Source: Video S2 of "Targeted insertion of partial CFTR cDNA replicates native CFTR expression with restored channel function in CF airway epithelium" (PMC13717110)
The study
The authors insert a partial CFTR cDNA (exons 2-27) into CFTR intron 1 of airway basal stem cells from people with cystic fibrosis, using Cas9/gRNA and a lentiviral donor (treatment called TI-1), then grow them without selection into airway epithelium at an air-liquid interface and test CFTR function.

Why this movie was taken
It is a live film of one TI-1-treated culture, genotype W1282X/R1162X if Video S2, at 4 weeks of differentiation. Label-free micro-optical coherence tomography, greyscale, one panel; no fluorescent markers. Mucus was washed off 48 h before imaging and cultures were pretreated with forskolin. Stated capture: 40 frames per second, 512 lines per frame. No scale bar or clock; the layers are not labelled. Such films were used to measure periciliary liquid depth and mucus transport rate.

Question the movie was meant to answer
Does mucus on this culture move, and if so, how and how fast?

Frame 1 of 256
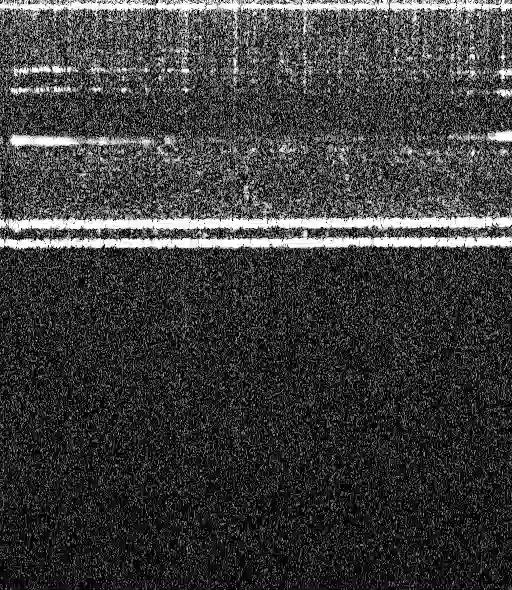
This is a human airway epithelium seen in cross-section, with contrast from light scatter. Basal stem cells have had four weeks to form a layer that normally includes ciliated and secretory cells. In healthy airway, CFTR passes chloride and bicarbonate, water follows, and the resulting periciliary liquid lets cilia beat and push the overlying mucus along. Both nonsense alleles, if this is the W1282X/R1162X culture, would leave little working CFTR. TI-1 puts exons 2-27 under the native promoter, in only a fraction of cells because there was no selection. Forskolin raises cAMP so that PKA can activate whatever CFTR is present. The film asks whether that is enough to move mucus.

The epithelium is probably the granular band resting on two continuous bright lines, most likely the faces of the filter support. The thin, patchy bright line above is probably the air-liquid surface, strongest toward the edges, where it may meet the beam squarely. Scattering clumps just beneath it could be mucus, ciliary tips or the apical cell border. The fainter paired lines higher up repeat the filter's spacing and are probably interference ghosts. The liquid appears shallow, but without a scale, and from one frame, neither hydration nor transport can be judged yet.

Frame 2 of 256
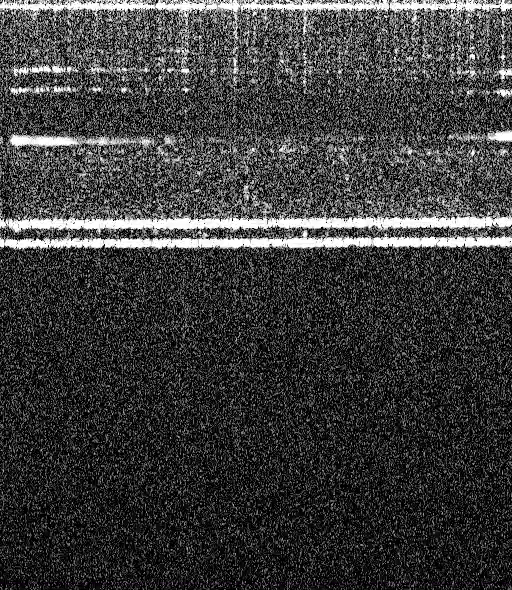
The epithelium and its surface layer show no change, but this frame cannot test whether anything is moving. It is almost certainly a repeat of the first capture, because even the fine speckle, which should be renewed with each new capture, is nearly the same. The unchanged scatter beneath the probable air-liquid surface, and the isolated speck deeper in the cell layer, therefore say nothing about transport.

The stillness would have been uninformative even in a new capture. At the stated 40 frames per second, 25 ms is only a fraction of one stroke for airway cilia, which beat at about 9 to 10 Hz in other human bronchial cultures (PMC3553101). Mucus moving at a millimetre or two per minute would advance less than a micrometre. Surface material that drifts over seconds while the deeper speck stays put would show transport. Clumps that belong to the apical cell border would not travel at all.

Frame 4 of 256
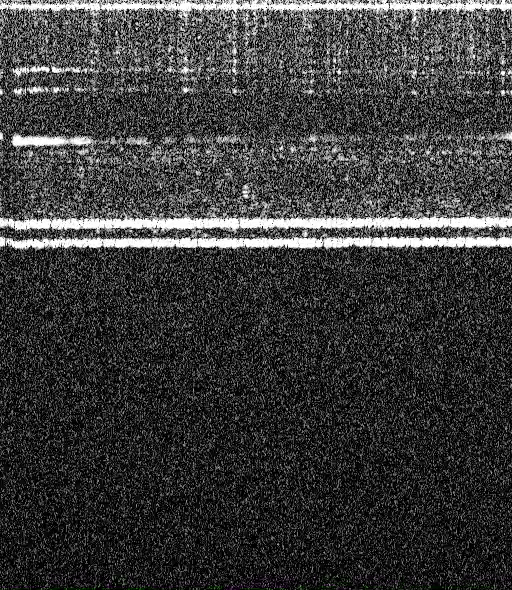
The surface liquid is reflecting light unevenly from moment to moment, while the cells beneath hold still. Over about 50 ms, if capture is at the stated rate, the bright stretches of the probable air-liquid surface shorten, then lengthen and break up differently, but the isolated speck in the cell layer stays put. A mirror-like surface returns light only where it is nearly square to the beam, so very small tilts would do this. Beating cilia could ripple a thin liquid layer this fast, but instrument vibration or scan jitter could too, and two intervals cannot show a beat rhythm.

The clumps just under the surface change in brightness and outline and cannot be followed from frame to frame, so no net mucus transport is visible yet. The upper paired lines brighten at the same places as the surface, supporting their reading as interference between surface and filter rather than as mucus.

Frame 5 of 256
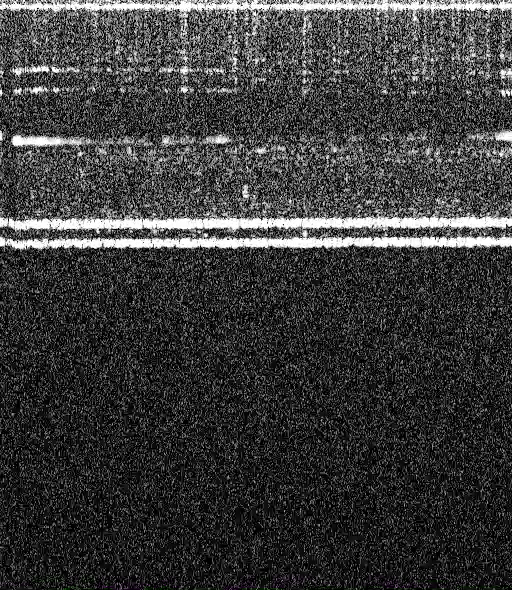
The surface liquid is changing its tilt or texture locally, over a cell layer that stays still. In one frame, about 25 ms at the stated rate, the probable air-liquid surface brightens in a short stretch near the middle of the culture and fades just beyond it, while the filter and the speck in the cell layer hold position. Shaking of the whole sample or scanner should have disturbed those too, so this weakens that explanation. It leaves ripples in the liquid, driven by cilia or by vibration of the fluid itself. Because each frame is built line by line, part of the patchiness along the surface may be change over time rather than shape.

The new bright stretch is not convincingly an older one that moved, and the clumps beneath again cannot be matched between frames. The surface is active, but neither a ciliary rhythm nor directed mucus transport has been shown.

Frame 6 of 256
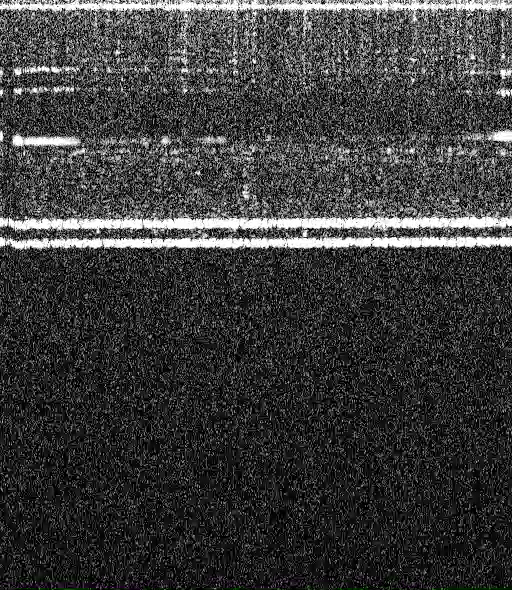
The surface liquid keeps changing its reflection in place, without visibly carrying material along. The stretch that brightened near the middle of the culture in the last frame dims but stays almost where it was, and a small bright spot beside it also holds position. The long reflection near one edge loses its faint tail and now ends abruptly, with the upper interference lines shortening to match. This looks more like liquid tilting locally than a bright patch sliding along, and cilia beating beneath a thin film could cause it. Fluid vibration remains possible, and the abrupt end may reflect a change during the line-by-line scan.

The clumps beneath appear in a different pattern that cannot be matched, while the deeper speck in the cell layer remains. A fixed spot over about 25 ms cannot rule out transport, since mucus at ordinary speeds would barely move. A beat rhythm or sustained drift is still needed to judge ciliary activity and mucus clearance.

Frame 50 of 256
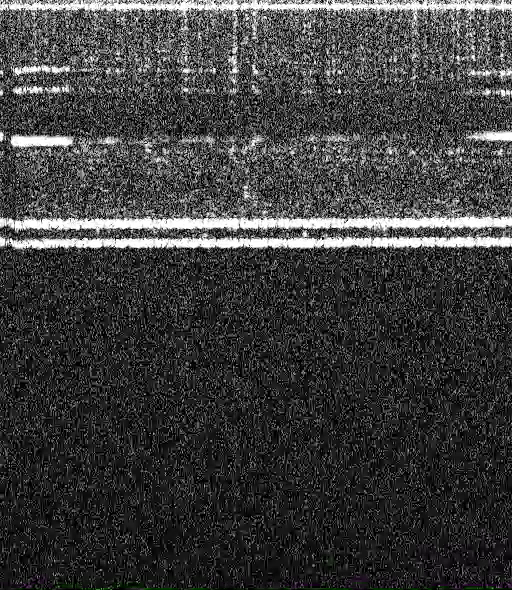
The culture is carrying material along its surface toward the long edge reflection, while faster ripples, probably driven by cilia, run the same way. A small scatterer between that reflection and mid-culture, with a faint strand hanging below it, moves steadily edgeward from about the start of the film. A second scatterer beyond mid-culture moves with it. Each covers roughly 15 to 18 scan lines between frame 6 and now, about 0.9 s at the stated rate because every fifth frame is a repeat. If the scan spans the 0.5 mm typical of this instrument (PMC3553101), that is about 17 to 20 µm/s, or a little over 1 mm/min. The deep speck and the scatter band along the cell surface do not move, so this is not sample drift. The moving strands are probably mucus.

The ripples return after about five distinct captures, close to 8 Hz, within the range of airway cilia elsewhere. My frame 6 reading of tilting in place was too narrow, because ripple phase advances toward the edge along several stretches. It does so tens of times faster than the strands, so the ripple itself is a wave, not mucus delivery. Surface height is unchanged, so hydration has not visibly altered.

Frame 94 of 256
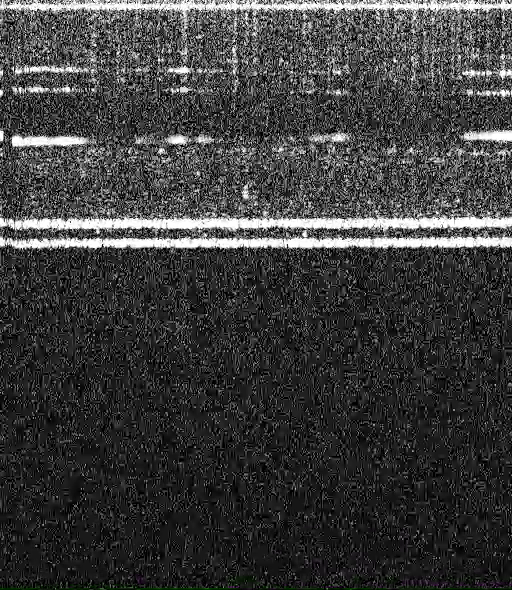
The cilia are probably still beating in a coordinated wave, and the surface layer above them keeps creeping toward the long edge reflection. Seven or so cycles after frame 50, the surface pattern still returns after about five distinct captures, close to 8 Hz. Its ripple continues to run edgeward over several stretches. A purely standing ripple would show no consistent direction, so this favours a travelling wave, like the metachrony that speeds mucus transport in human and ferret airways (PMC11444503). Bending of the surface itself is the evidence here, as individual cilia are not resolved.

Averaged over several beats, the relief of the surface has shifted edgeward by about 6 to 11 scan lines since frame 50, in about 0.9 s. The reflection at the opposite edge has also advanced toward mid-culture. That is slower than the strands seen earlier, perhaps because some patches reflect fixed curvature as well as carried mucus. The band of scatter just above the cells keeps its place and is better read as ciliary tips or the apical cell border than as moving mucus. Surface height is steady. Beating and transport alone do not demonstrate restored CFTR.

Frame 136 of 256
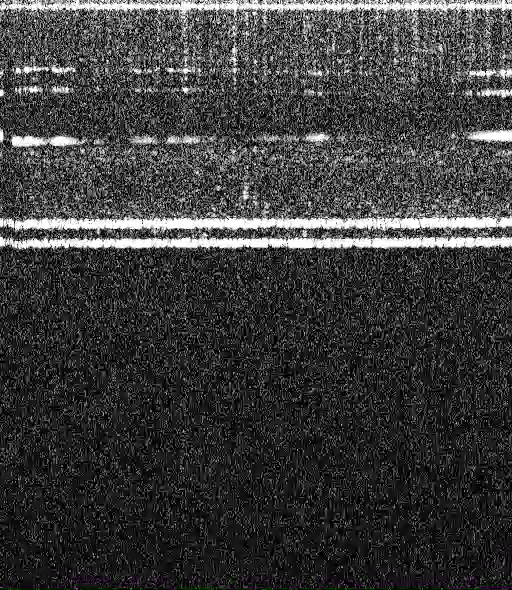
The surface layer is still being carried toward the long edge reflection while the ripple, probably ciliary, continues at close to 8 Hz. Since frame 94, about 0.85 s at the stated rate, the beat-averaged pattern of bright patches has moved edgeward by about 8 to 13 scan lines. Within any one cycle this shift is hidden, because the patches swing and change their tails by as much. The patches therefore behave partly as relief on a moving mucus layer, not as a surface shape fixed by the cells below.

A compact bright patch between mid-culture and the opposite edge now travels with this flow, and faint scatter hangs beneath it toward the cells. This probably marks another mucus strand bound to the surface layer, because it moves with it while the cell-surface band beneath stays put. Over the latest cycle the long reflection splits, joins and splits again, as expected from passing waves.

The unchanged surface height gives no sign of changing hydration, so the layer is moving without visibly thinning or deepening.

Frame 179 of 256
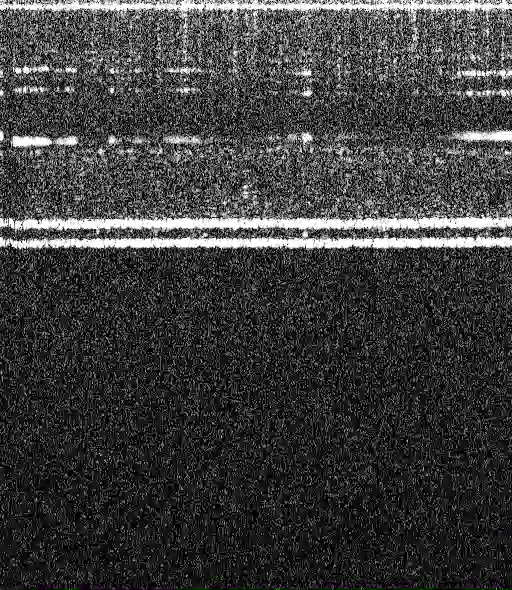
The culture is still moving mucus, probably by ciliary beating, since two surface scatterers travel together over cells that stay still. The compact patch between mid-culture and the opposite edge has moved about 14 scan lines toward the long edge reflection since frame 136, with a strand visible beneath it partway. That is about 16 µm/s, close to 1 mm/min, if the scan spans 0.5 mm. A small bright spot between the long reflection and the next patch has appeared since about frame 163 and drifts the same way at a similar speed. Over one six-frame cycle it moves only about two lines, so it seems to stay put while its brightness flickers. The longer track identifies it as a carried particle or dent in the layer.

The ripple continues near 8 Hz and the long reflection has shortened, as expected if the part of the surface facing the beam is itself being carried off. Surface height is unchanged, giving no sign of net fluid gain or loss.

Axonemal dynein powers beating without needing CFTR, and in other airway cells cAMP, which forskolin raises, can speed it. Neither rhythm nor transport in this one film can credit TI-1.

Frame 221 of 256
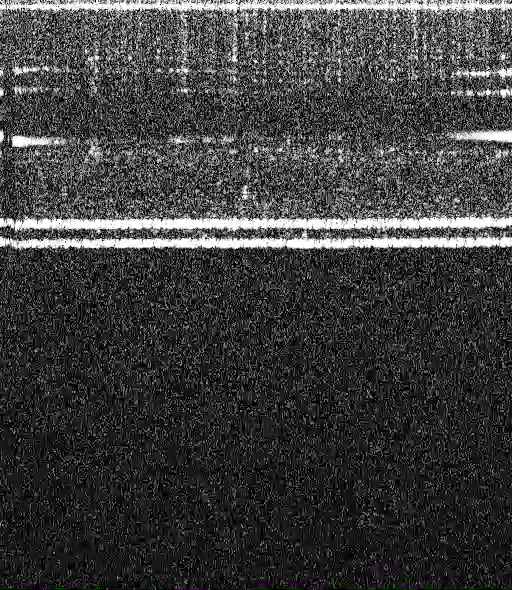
The surface layer has changed its relief because it is moving, with at least two features carried toward the long edge reflection since frame 179. The bright spot near that reflection has moved on by roughly 18 scan lines and now shows as a clump with a strand reaching down toward the cells. The spot between mid-culture and the opposite edge is dimmer but not lost, and has moved about 15 lines the same way. Both travel at about 17 to 20 µm/s, a little over 1 mm/min, if the scan spans 0.5 mm. The filter, the deeper speck and the cell-surface band hold position. Within one cycle the clump shifts only about two lines and looks stationary, but it is not tethered there.

The strand hangs across the liquid gap while moving with the surface, so it is probably mucus bound to the layer above and dragged through or over the cilia.

The rhythm weakened at mid-culture around frames 180 to 205 but is present again there, and it continues in both edge reflections near 8 to 9 Hz. Ciliary beating therefore probably never stopped. Surface height is unchanged where measurable, so transport is seen without any visible change in hydration.

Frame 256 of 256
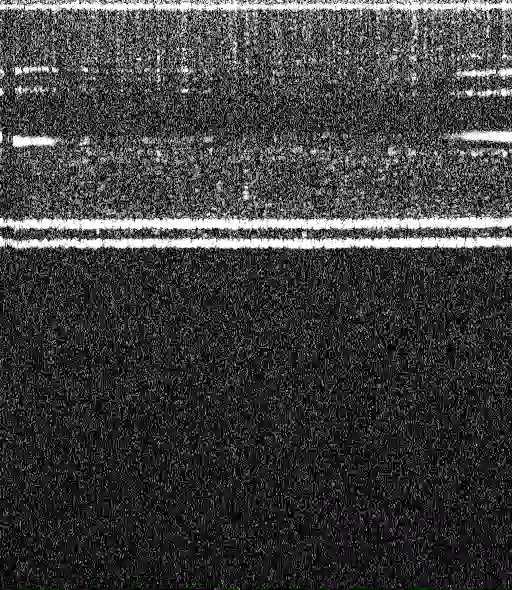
The culture is still transporting mucus and rippling as the film ends. The small scatterer at the surface between the mid-culture patch and the nearer edge is the clump of frame 221, followed continuously between the two frames. It has moved edgeward by about 8 to 10 scan lines, and its hanging strand has faded. Its partner beyond mid-culture, now faint, has moved about 13 lines the same way. These are about 11 to 19 µm/s if the scan spans 0.5 mm, so the nearer clump has perhaps slowed. Over a single cycle either seems nearly still.

In the latest cycle the patch near mid-culture brightens, lengthens, gains a neighbour and fades, repeating after about five distinct captures, near 8 Hz. This fits coordinated cilia continuing to drive a surface wave beneath and through a layer they also carry along.

Surface height, the deeper speck and the cell-surface scatter are unchanged. Over the film's 205 distinct captures, about 5.1 s at the stated rate, directed mucus transport is visible and its direction does not reverse. Its absolute speed depends on an unstated scan width, and without an untreated culture it cannot establish CFTR rescue.

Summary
This airway epithelium moves its surface layer sideways over still cells. In healthy airway, CFTR secretes the chloride and bicarbonate that hydrate the layer, and dynein-driven cilia push mucus across it. Here the surface rippled at about 8.4 Hz throughout the film, at one site or another, probably because cilia were beating. Along most stretches the ripple ran toward the long edge reflection. Small scatterers at the surface, some with strands hanging toward the cells, were carried the same way, but tens of times more slowly.

The slow changes in relief, including the retreat of one edge reflection and the lengthening of the other, fit this transport. The deeper speck and the scatter band at the cell surface stayed in place. Surface height stayed steady, showing no resolvable gain or loss of liquid. Every fifth frame is a repeat, so the film holds 205 captures, about 5.1 s at the stated rate.

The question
Yes, the mucus moves, steadily and in one direction. Four surface scatterers travelled toward the long edge reflection at about 0.41 to 0.51 scan lines per capture, or 16 to 20 lines per second. If the scan spans the 0.5 mm typical of this instrument (PMC3553101), that is about 16 to 20 µm/s, roughly 1 mm/min. The scan width is not stated, and a true capture rate of 32 per second would lower the speeds and beat rate by a fifth. Identification as mucus rests on the strands moving with the surface layer, as nothing is stained.

The speed alone gives no verdict on CFTR rescue. By the same kind of imaging, other human bronchial cultures moved mucus at 24 ± 15 µm/s (PMC3553101). Vehicle-treated cystic fibrosis cultures averaged 1.0 ± 0.2 mm/min, rising to 2.4 with CFTR modulators (PMC9602792). One treated film without its untreated partner cannot be placed between these.

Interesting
1. The ripple travels with the mucus, not against it. Its phase advanced toward the long edge reflection in nearly every stretch with a strong rhythm, unlike a simulated standing ripple, and metachrony elsewhere raises transport by nearly half (PMC11444503). The paper's other film pulsed at about 5.9 Hz without a consistent wave direction, which argues against one fixed instrument vibration. Confidence is good in the direction and moderate in cilia as the cause. En face imaging with a dynein inhibitor would test it.

2. Strands cross the liquid gap and still move with the surface. They could be mucus dragged through the ciliary layer, which would add friction, or free threads hanging from the layer. Confidence in their motion is high, in their identity moderate. Mucin staining and imaging before and after a mucus-reducing agent would distinguish these.

3. The scatter just above the cells never moved while the layer over it did. That favours ciliary tips or apical border over mucus, although tethered mucus remains possible. The contrast would make it a good base for measuring periciliary depth. Confidence in its stillness is high. Cilia and mucin staining of the same region would settle its identity.

